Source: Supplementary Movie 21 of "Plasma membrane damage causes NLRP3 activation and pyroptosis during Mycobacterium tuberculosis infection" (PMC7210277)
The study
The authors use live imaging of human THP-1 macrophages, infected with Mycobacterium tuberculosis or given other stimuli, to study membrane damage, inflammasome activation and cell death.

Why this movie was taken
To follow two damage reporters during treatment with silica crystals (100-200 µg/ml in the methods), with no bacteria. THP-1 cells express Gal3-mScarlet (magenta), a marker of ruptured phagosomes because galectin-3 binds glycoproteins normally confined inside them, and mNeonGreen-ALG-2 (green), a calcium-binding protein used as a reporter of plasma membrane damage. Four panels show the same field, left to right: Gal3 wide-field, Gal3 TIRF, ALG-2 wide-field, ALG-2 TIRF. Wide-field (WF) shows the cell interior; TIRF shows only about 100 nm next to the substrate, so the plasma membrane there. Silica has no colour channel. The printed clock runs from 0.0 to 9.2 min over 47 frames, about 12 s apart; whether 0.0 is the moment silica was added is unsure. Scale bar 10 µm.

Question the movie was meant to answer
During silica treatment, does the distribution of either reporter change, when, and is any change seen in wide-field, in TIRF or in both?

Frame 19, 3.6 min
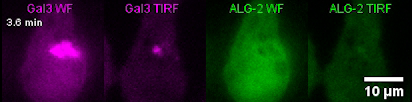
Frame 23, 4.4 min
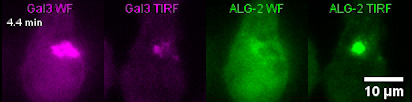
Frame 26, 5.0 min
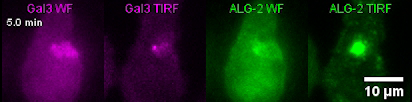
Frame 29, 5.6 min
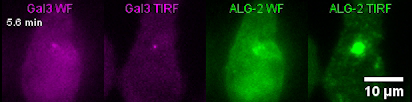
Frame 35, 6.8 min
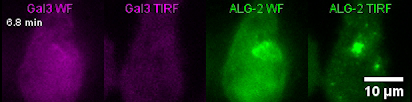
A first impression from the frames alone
A large Gal3-labelled compartment loses its Gal3 within about a minute, shortly after the strong ALG-2 response. Seen: the saturated Gal3 mass, 7 to 8 µm long, is still strong at 4.6 to 4.8 min, fades most steeply at 4.8 to 5.2 min and is nearly gone by 5.6 min. Gal3 in TIRF is broadest at 4.8 to 5.0 min, just before it disappears. The compartment itself remains, because ALG-2 later outlines it. Established: Gal3 on ruptured vacuoles is commonly used as a lasting mark that is cleared slowly by removal of the organelle. Inference: the bound pool was probably lost with its glycan ligands, for example by discharge of lumenal glycoproteins into the cytosol or through a surface opening, or by protease cleavage. If this is general, Gal3-negative compartments can be badly ruptured ones, and endpoint Gal3 counts would miss them.

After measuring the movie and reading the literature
Damage marker abruptly leaves a silica-ruptured compartment
In one silica-treated macrophage, a large ruptured internal compartment loses nearly all its galectin-3 label in about a minute and a half, along its whole length at once, starting just as a reporter of surface damage lights up beneath it; the cause was not tested.

What was not tested comes first. This is one event in one cell; no lumenal cargo, impermeant dye, inhibitor, z-stack or unsaturated data exist here, so the cause is open. Among five cells with a Gal3 mass that later gained ALG-2, only this one lost its Gal3 while intact. The other four, in Movies 16, 22, 15 and 20, kept it until lysis or the end of the movie.

What is seen is firm. Galectin-3 is commonly read as a lasting flag on ruptured compartments. Here a mass about 7 µm long, saturated at 3-4 min, falls to near cytosolic level between 4.2 and 6.0 min, with a half-time near 0.44 min. The whole length reaches half-loss at 5.00 min (IQR 4.96-5.05), so it is not removed from one end. Gal3 in TIRF broadens, peaks at 4.8-5.0 min and vanishes. Bleaching is unlikely because the neighbour in TIRF is flat. The first step falls in the same 12 s frame as the ALG-2 jump, not clearly after it. ALG-2 later outlines the compartment, though its gain is graded and absent at the right end.

Where the Gal3 went is unresolved. Cytosolic Gal3 rises, but so does ALG-2, leaving the ratio flat. Panel-wide Gal3 ends slightly below its start, which clipping and cropping make weak evidence of escape. Reversible dips of a third to a half in Movies 22 and 16 show that movement or focus can mimic partial loss; the loss here is nearly complete and lasting.

Movies 22 and 15 lose Gal3 from the mass when the cell lyses, with ALG-2 largely retained. My inference is that access of medium lets Gal3 leave, at lysis or, in this cell, through a wound beside the compartment. I put this at about 35%; dissociation into the cytosol is nearly as likely. The reader's general claim about endpoint Gal3 counts is not supported.

Fig. 8a, the only figure of this cell, stops at +5 min with the mass still bright. Fig. 6, Supplementary Fig. 7, and the text and review passages searched do not report the loss. The nearest paper opened shows Gal3 condensates with ALG-2 secreted over hours after silica or LLOMe without plasma-membrane damage. What remains new is the speed, the synchrony and the coincidence with surface ALG-2, in one cell. The search covered open abstracts only.

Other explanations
1. Dissociation or ligand loss into the cytosol without a surface opening (about 30%). For: Gal3 TIRF background rises 37.9 to 48.3 during the loss, neighbour flat. Against: ALG-2 TIRF rises too, so shape or adhesion change explains it equally well; the ALG-2-normalised wide-field ratio does not recover. 
2. Expulsion of Gal3-rich content or membrane at the surface (about 12%). For: Gal3 spreads in TIRF at 4.2-5.0 min before vanishing; Gal3 secretion after silica is published. Against: nothing is seen leaving and ALG-2 remains. 
3. Movement or defocus of the mass (about 12%). For: the cell changes shape at 4.6-5.6 min; ALG-2 does not rise at the right end; in Movie 22 the Gal3 spot dips reversibly from 229 to 155 before lysis and in Movie 16 the bright Gal3 area dips 1282 to 659 and recovers, so dips of a third to a half occur without real loss. Against: here the loss is near total, lasts to the end, appears in wide-field and TIRF, and edges stay sharp. 
4. Proteolysis, or acid dimming of mScarlet after resealing (about 9%). For: ALG-2 belongs to the repair machinery. Against: the loss starts at the ALG-2 jump; neither was tested here. 
5. Bleaching or display change (about 2%). Against: neighbour TIRF and the cytosol are stable.

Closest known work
PMC13542199 (opened, keyword passages), the nearest. Same: lysosomal damage including silica, Gal3 accumulation on exposed glycoproteins, ALG-2 at the Gal3, and later loss of Gal3 puncta with secretion. Differs: puncta disappear over a 4 h chase, HeLa/A549, vesicular secretion, no significant LDH release and explicitly not plasma-membrane damage. Left as new: one compartment in one macrophage losing Gal3 synchronously in about a minute and a half, from the frame of the ALG-2 surface signal. 
PMC7210277 (source, opened): same cell, loss not described. 
PMC9173619 (opened, passages): live Gal3 at Yersinia phagosomes; the translocon signal fades after Gal3 arrives, not Gal3. 
PMC13358411 (not opened, abstract opening): RNF115 needed for removal of Gal3 from damaged lysosomes, the ubiquitin-dependent clearance route. 
PMC10611922 (not opened, abstract): soluble proteins leave pyroptotic corpses while organelles stay, which fits Gal3 loss at lysis. 
PMC7416114, PMC7507578, PMC6282207 (not opened): vacuole breakage and ESCRT/LRRK2 responses.

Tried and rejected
Cytosolic Gal3 recovery as proof of return to the cytosol: rejected, ALG-2 rises equally. A wave of loss spreading from the wound: rejected, strips lose Gal3 together. Whole-panel mass balance as proof of escape: not decisive, peak clipped and cell cropped. ALG-2 as sufficient for Gal3 loss: rejected, 4 of 5 cells keep Gal3. ALG-2 TIRF centroids locked onto the printed scale bar in several frames; only frames 24-28 were used. Movies 20 and 25 were judged by eye only.

